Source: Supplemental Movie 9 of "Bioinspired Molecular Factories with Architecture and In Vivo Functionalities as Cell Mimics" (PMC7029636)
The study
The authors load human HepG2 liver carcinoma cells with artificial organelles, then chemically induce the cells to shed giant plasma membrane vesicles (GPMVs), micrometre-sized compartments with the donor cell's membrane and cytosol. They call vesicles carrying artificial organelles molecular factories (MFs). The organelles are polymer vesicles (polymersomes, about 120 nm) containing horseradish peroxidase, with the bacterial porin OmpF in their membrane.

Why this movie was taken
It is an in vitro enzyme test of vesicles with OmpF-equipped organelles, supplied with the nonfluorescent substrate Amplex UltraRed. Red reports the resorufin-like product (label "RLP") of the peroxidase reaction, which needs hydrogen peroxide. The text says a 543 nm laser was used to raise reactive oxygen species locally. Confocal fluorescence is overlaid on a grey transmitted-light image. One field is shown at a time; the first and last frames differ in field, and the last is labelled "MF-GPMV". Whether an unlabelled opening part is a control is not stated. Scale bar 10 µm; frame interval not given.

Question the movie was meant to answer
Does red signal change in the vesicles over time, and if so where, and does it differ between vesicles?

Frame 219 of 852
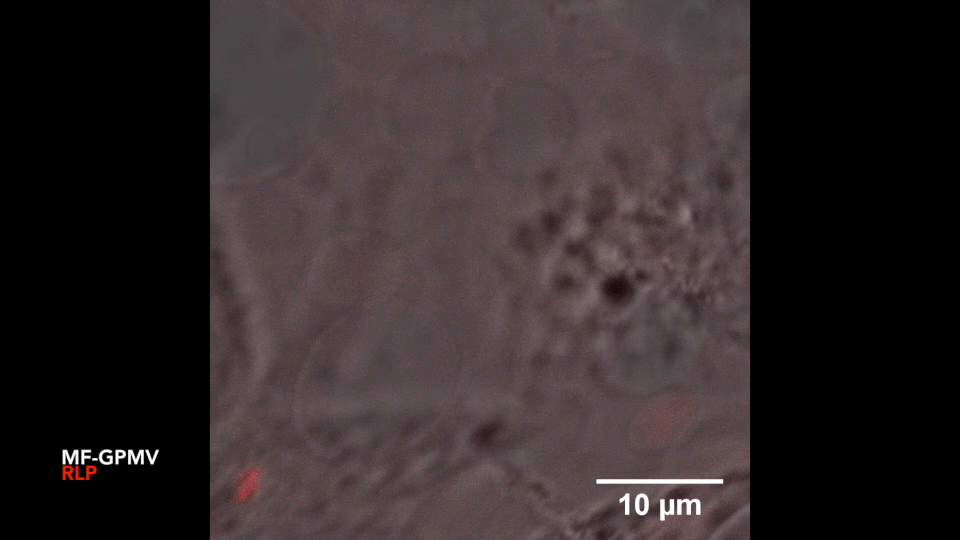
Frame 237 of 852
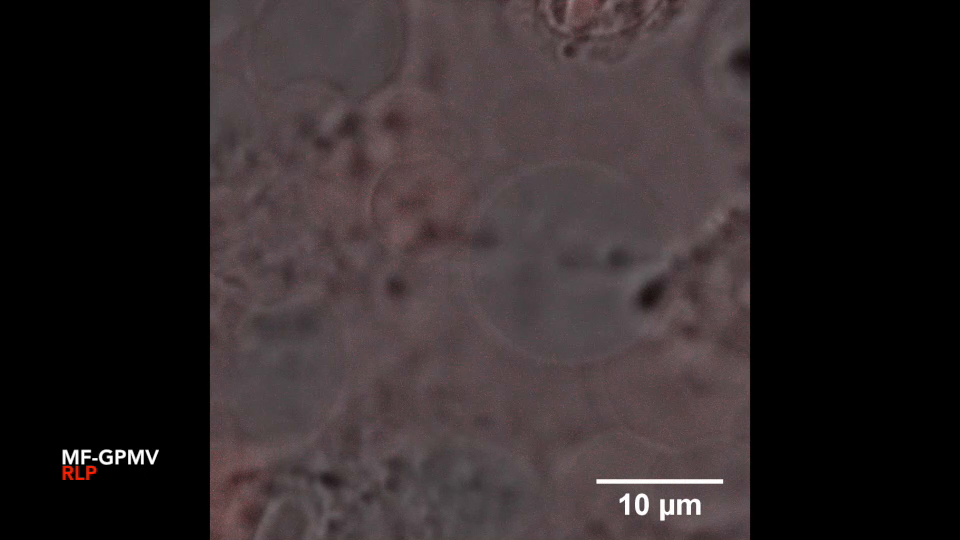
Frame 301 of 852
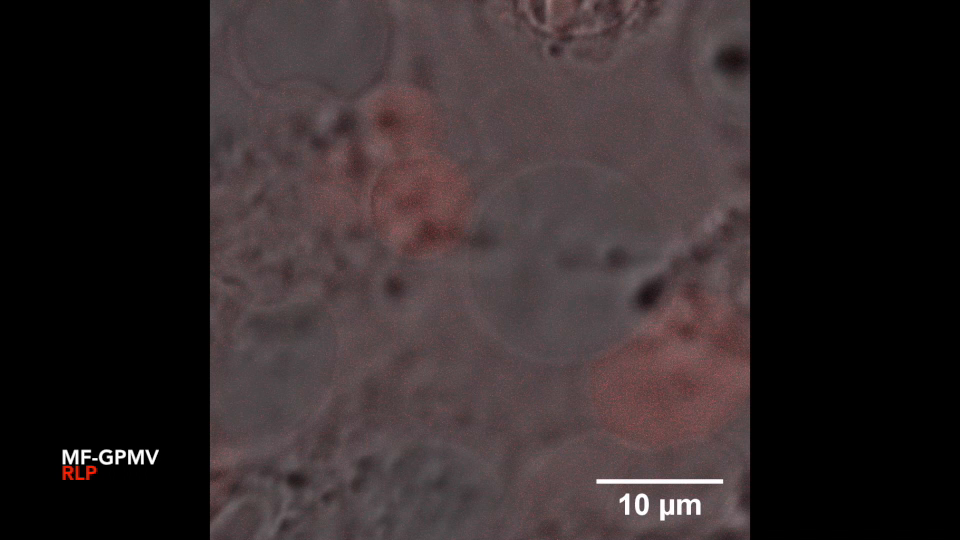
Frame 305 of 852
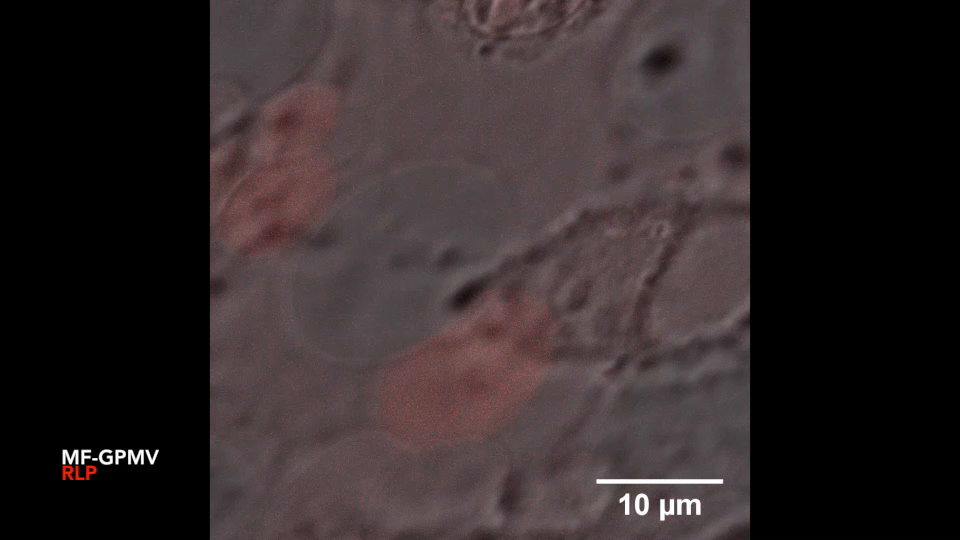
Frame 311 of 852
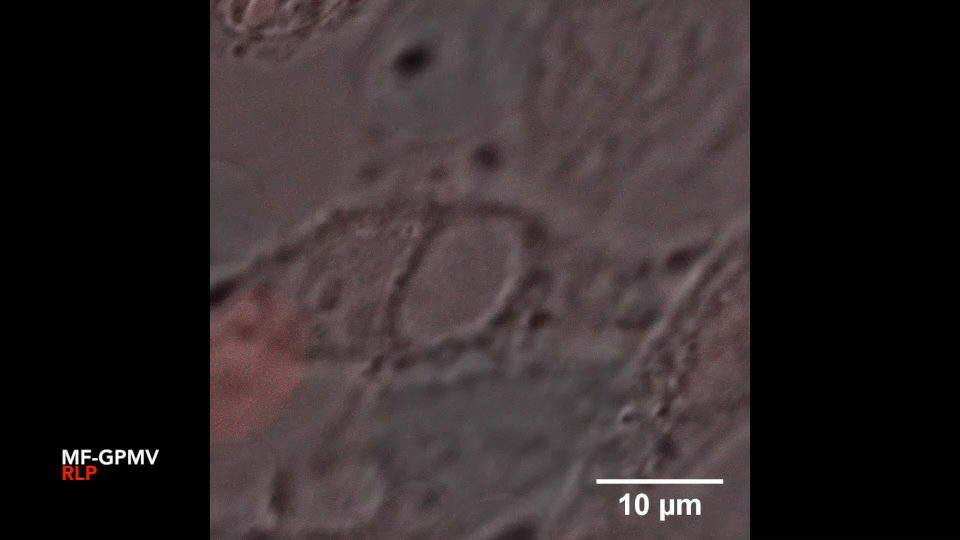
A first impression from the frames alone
Each followed producer enters low and fills only after scanning of its area begins, even late in the movie. Seen: separate compartments brighten together once the area is held under the scan. The last producer, met near the end of the movie, is still only just above the medium on entry and then fills. Inference: if vesicles made product in the dark, those first viewed late should already be full, so each reaction clock probably starts with local 543 nm exposure. This fits light-supplied peroxide. It also fits photo-oxidation of the substrate sensitised by resorufin-like product. The slowing rise in the large producer argues against pure runaway self-amplification, though substrate depletion could hide that. Silent neighbours under the same light show that something inside the vesicle is also needed.

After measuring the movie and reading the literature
Vesicles redden under the scanning laser
Vesicles turn red while the microscope laser scans them, and the one group that could be found again after leaving view had lost about half its colour; the paper says it used light this way, but its figure suggests this movie is really the control lacking the pore protein.

What cannot be tested here comes first: I found no dark control, catalase test or peroxidase-free vesicle with resorufin, so the chemistry stays open.

The observation mostly holds. Of seven compartments tracked in the main file, five entered at 9-35% of their peak and filled under the scan, among them the large one (3.3 to 23.2) and the last one, met at frame 825 (4.2 to 14.4). One small vesicle entered at nearly half its later level, and one edge group was already at 10 when first measured. 'Each' is too strong, and 'even late' rests on one vesicle here. A silent vesicle and the medium changed by about 1 to 1.5 units, so gain or focus drift is not the cause.

The best evidence is one dark gap. The edge group stood at 10-11.5 at frames 141-165, left the field, and returned at 225 as part of the 8 um group with matching texture (NCC 0.95) but only 5.2; it then rose to 9.3. A small vesicle kept in view rose meanwhile. This is 1 of 1 group, near the field edge. It also means the 237-301 group was not a first encounter.

In the companion file 9 of 10 tracked vesicles entered at 1-21% of peak; the tenth's entry was missed. Later ones tended to enter somewhat higher (rho 0.59, p 0.10), which weakly favours some dark product.

The paper already says that light was used to start the signal and that it falls when light stops, after two hours with substrate and peroxide. The finding is thus in the source paper.

Peroxidase fed by light-made peroxide and photo-oxidation of the dye are both possible. Green light does the latter to Amplex Red (PMC7954804), and HepG2 esterase could seed product (PMC4708625). Slowing traces do not decide, and two of the main traces do not slow.

A caution is more useful than the claim. Frames 551-623 match Fig. 5D, the control without OmpF, and frame 673 of the companion matches Fig. 5C, with OmpF: two of two panels crossed, judged by eye. Scan spacing differs in the same direction. Probably the files were exchanged. Then the 'producers' are control vesicles. The early fields join that field only through fast stage moves, so a compiled movie or switched panels remain possible.

The deciding experiments are dark incubation with single snapshots, catalase, and peroxidase-free vesicles given resorufin; the authors' raw file names would settle the identity.

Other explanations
1. Reaction in the dark as sole cause (HRP with the added H2O2, or HepG2 carboxylesterase). Against: mostly low entry after 2 h incubation; loss in the one dark gap. For: two main-file tracks not seen low, cell bodies red on entry, a rising trend of entry level with time in file 10, and esterase conversion without HRP shown in HepG2 (PMC4708625). 0.07. Some dark seeding is quite possible.
2. Focus, gain or edge artefact. Against: flat silent vesicle and medium; NCC 0.95 on return; an in-view vesicle rises meanwhile. For: the re-identified ROI lay near the field edge before the gap; n=1; and a 'silent' vesicle in file 10 rose 12.7->18.9 while medium went 24.0->25.1, likely glare from bright neighbours or slow filling. 0.05.
3. Pure runaway self-sensitisation. The sigmoid of PMC7954804 is not seen consistently; the quadratic term has both signs. Not excluded, since leak, bleaching or depletion hides it.
4. Full OmpF-gated HRP activity in this file, as labelled. Requires figure panels, not files, to be switched, or a compiled file. About 0.2.
5. Operator selection: staying on vesicles that fill explains why followed ones fill, and following by eye may favour low starters. It does not explain the dark-gap loss.

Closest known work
Nearest: PMC7029636 (source, opened), which states both the light start and the fall after light. Left as new: only the re-identified dark-gap measurement (n=1), the entry levels, and the crossed movie/figure identity.
PMC7954804 (opened in passages): 535 nm light drives autocatalytic photo-oxidation of Amplex Red after HRP makes some resorufin; wells, not vesicles; Amplex Red, not UltraRed; sigmoid.
PMC4708625 (opened in passages): carboxylesterase makes resorufin from Amplex Red without HRP or H2O2, also in HepG2; kept from light.
Zhao, Summers & Mason 2012 on photo-oxidation of Amplex Red: known only from reference lists, not read.
PMC5859287 (not opened): HRP/porin artificial organelles.

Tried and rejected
Against or inconclusive: entry level rises with time in file 10 (rho 0.59, p 0.10); main-file test rho 0.15 with n=5 has little power; one small vesicle entered near half of peak; the right-edge group was flat at 141-165; a neighbour taken as silent in file 10 rose by 6 units; acceleration test mixed.
Failed methods: phase correlation (static scale bar, scan shear; API error); overlap NCC worked only for small moves. ROIs were keyed by hand; o1 small at 49-53 and o3 sph at 605-611 missed the vesicle during motion, and dips of the small main vesicle at 165 and 229 are ROI or edge misses. Re-identification used template matching.
Rejected: files 9 and 10 being the same movie. Figure-to-field match is by eye. Display scaling may differ between files. Five light or photo-oxidation related or imaging searches did not bring up the 2012 paper.

